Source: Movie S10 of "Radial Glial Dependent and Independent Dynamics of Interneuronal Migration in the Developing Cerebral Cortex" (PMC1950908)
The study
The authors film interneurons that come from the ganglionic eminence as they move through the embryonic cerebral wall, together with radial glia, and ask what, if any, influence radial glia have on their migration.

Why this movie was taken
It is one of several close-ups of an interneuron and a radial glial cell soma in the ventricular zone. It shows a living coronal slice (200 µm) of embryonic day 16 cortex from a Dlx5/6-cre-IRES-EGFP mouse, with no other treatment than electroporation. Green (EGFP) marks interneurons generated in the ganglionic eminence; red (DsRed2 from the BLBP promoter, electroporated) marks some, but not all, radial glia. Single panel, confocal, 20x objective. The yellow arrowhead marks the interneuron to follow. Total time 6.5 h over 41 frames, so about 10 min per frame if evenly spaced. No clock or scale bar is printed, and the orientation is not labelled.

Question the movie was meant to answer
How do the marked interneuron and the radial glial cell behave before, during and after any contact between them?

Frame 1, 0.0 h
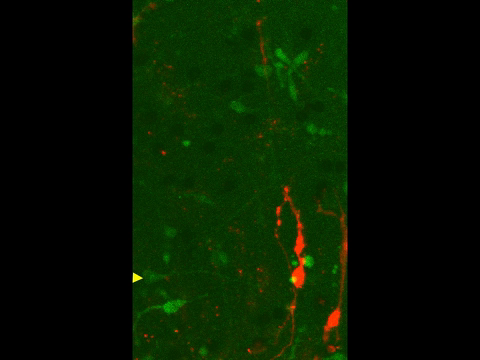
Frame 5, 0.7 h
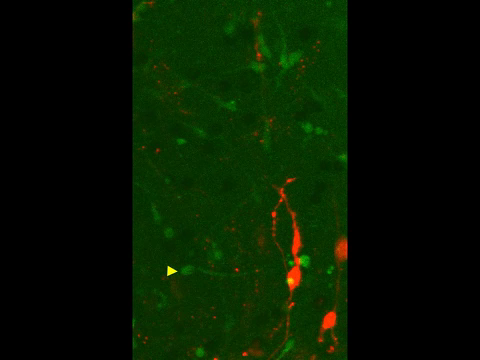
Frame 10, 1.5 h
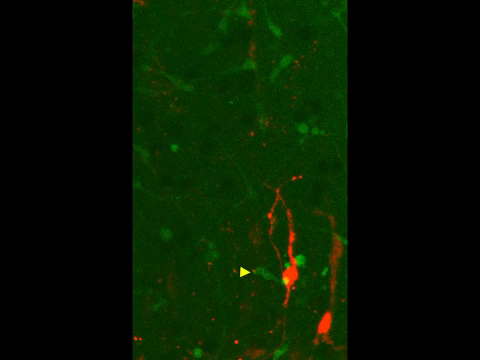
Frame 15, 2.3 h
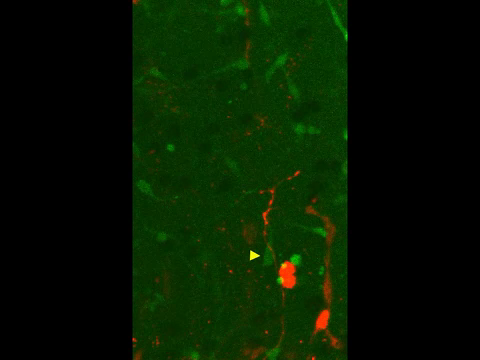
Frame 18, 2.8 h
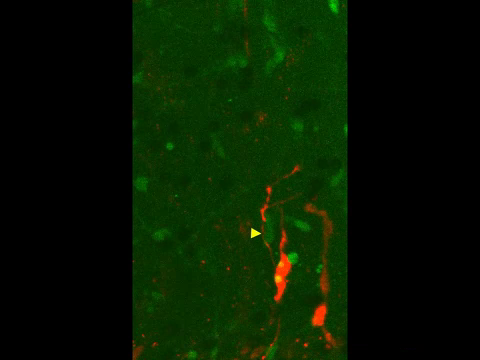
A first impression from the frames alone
Two sets of processes meet at one soma: thick ones are lost in mitosis while thin ones persist. Seen: before division the soma appears to carry a thick pial and a thick ventricular process, both withdrawn by 2.1 h. A thin beaded fibre and a faint ventricle-directed thread in line with it stay labelled past the sphere. Later the fibre ends at the lower daughter, yet the faint thread lies beside, not in line with, that daughter's hooked process at 4.4-4.9 h. Inference: either one cell retains thin radial threads through mitosis while losing separate thick extensions, or the thin fibre and thread belong to a second glial cell with an unseen soma. The first would make this an unusually branched progenitor; the second would make the divider look more like an intermediate progenitor and undo the fibre-inheritance reading.

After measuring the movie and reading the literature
Dividing cell probably borders another cell's thin fibre
In one dividing progenitor in a mouse embryonic brain slice, the thick processes vanish at division while a thin thread stays visible and passes along the edge of the rounded cell, so the thread more likely belongs to a neighbouring glial cell, although this is not proven.

What cannot be settled comes first: this is one dividing cell in one movie, without depth information, and no second soma is visible. Ownership of the thin fibre is therefore inferred.

The first reader's description holds. The cell carries a thick pial process and, from about 1 h, a thick ventricular one. The pial process falls to noise as the cell rounds in frames 13-15, and returns along nearly the same path in frames 16-17. A thin beaded pial fibre and a faint ventricular thread remain visible in all three rounded frames.

Whose thread is it? In 4 of 4 mitotic frames the curve joining fibre and thread runs along the left edge of the sphere, 0.68-1.14 radii from its centre. As a control I measured a non-dividing radial glial cell in S11 whose processes are plainly its own: in 23 of 23 usable frames the curve lies within 0.38 radii. The thread seen below the sphere and the fibre later exposed above the lower daughter also occupy the same place to 1-1.5 px, so they are probably one structure. The lower daughter's hooked process is separate from the thread. I therefore favour, at about 60-65%, a short bipolar basal-type progenitor dividing against another glial cell's fibre.

Some measurements go against this. In the 8 of 13 late frames with a good fit, the filament passes only 0.14-0.58 radii from the lower daughter's centre, about as central as an owned process. The control cell was not in mitosis. The thread shifts sideways by about 5 px, although a neighbouring soma shifts equally. Bead tracking was inconclusive. The rival, that the divider owns the filament and keeps it through mitosis, stays at about 30%: persistent beaded fibres are known in dividing radial glia (PMC5290330). It requires two pial and two ventricular processes on one cell, with the beaded one present about 2 h before rounding.

The source paper reports an apparently asymmetric radial glial division and, in the text and figures examined, says nothing about these processes. Mouse basal progenitors are known to retract the apical process before dividing away from the ventricle (PMC2398773). Four sister movies offered no comparable division, so repetition is untestable.

The useful message is a caution for this movie: the thin fibre is not safe evidence that one daughter inherited a radial fibre. Cell identity, cause of the process loss and true withdrawal versus thinning are all untested. Interest is low because each ingredient is known.

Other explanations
A) The divider owns the filament and keeps thin threads through mitosis, about 30%. For: thinned beaded fibres persist through M phase in radial glia (PMC5290330); fibre and soma touch; the lower daughter sits nearly on the filament (0.14-0.58 radii, 8 usable frames). Against: edge position at the sphere compared with S11; needs two pial and two ventricular processes; the thin beaded fibre is there about 2 h before rounding, beside a separate thick process, so it is not the main process thinned for mitosis.
B) Mixed ownership of fibre and thread, about 5%. Against: one smooth curve fits both.
C) Artefact of drift, bleaching or focus, a few per cent: about 37 px of leftward drift was corrected, and the thick process goes and returns while the fibre beside it stays visible.
D) Thick process thinned below detection rather than withdrawn: open, and independent of A-C. It re-forms along nearly the same path in frames 16-17, i.e. 10-20 min after the last frame without it.

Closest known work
Nearest: PMC2398773 (Attardo 2008, passages opened): mouse basal progenitors retract the apical process before mitosis and lack ventricular contact when dividing. Same: loss of the ventricular process and division away from the ventricle. Different: no companion fibre in the passages read. PMC5290330 (passages opened): human radial glia keep a thinned, beaded basal fibre through M phase; neuroepithelial cells retract theirs and daughters regrow one within an hour; a daughter is shown migrating along its sister's basal process. Same: each ingredient. Different: human tissue, and no thick-plus-thin pair on one cell in the passages read. PMC3083489 (tried for mouse outer radial glia) was not in the open collection. PMC11098750 was seen only as a search opening. Left as new: only the thick-plus-thin arrangement at one dividing soma, most simply explained by two cells.

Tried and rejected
Trace in frames 17-18 was captured by the printed arrowhead and not used. The first overlap test sometimes locked onto a bright punctum or the sphere edge and was repeated with a tighter window; at y 288 it still caught a punctum, so only y 290-294 is quoted. The overlap shows continuity but does not by itself tell a passing fibre from a soma strung on its own fibre. Left/right sphere halos below the widest row were inconclusive. Late frames 29 and 37-40 had poor fits (0.7-3.6 px) and were dropped. Bead tracking was inconclusive. Brightness over time was not used for ownership, since focus affects it. S9's lower cell rounds or fragments late without a clear mitosis.

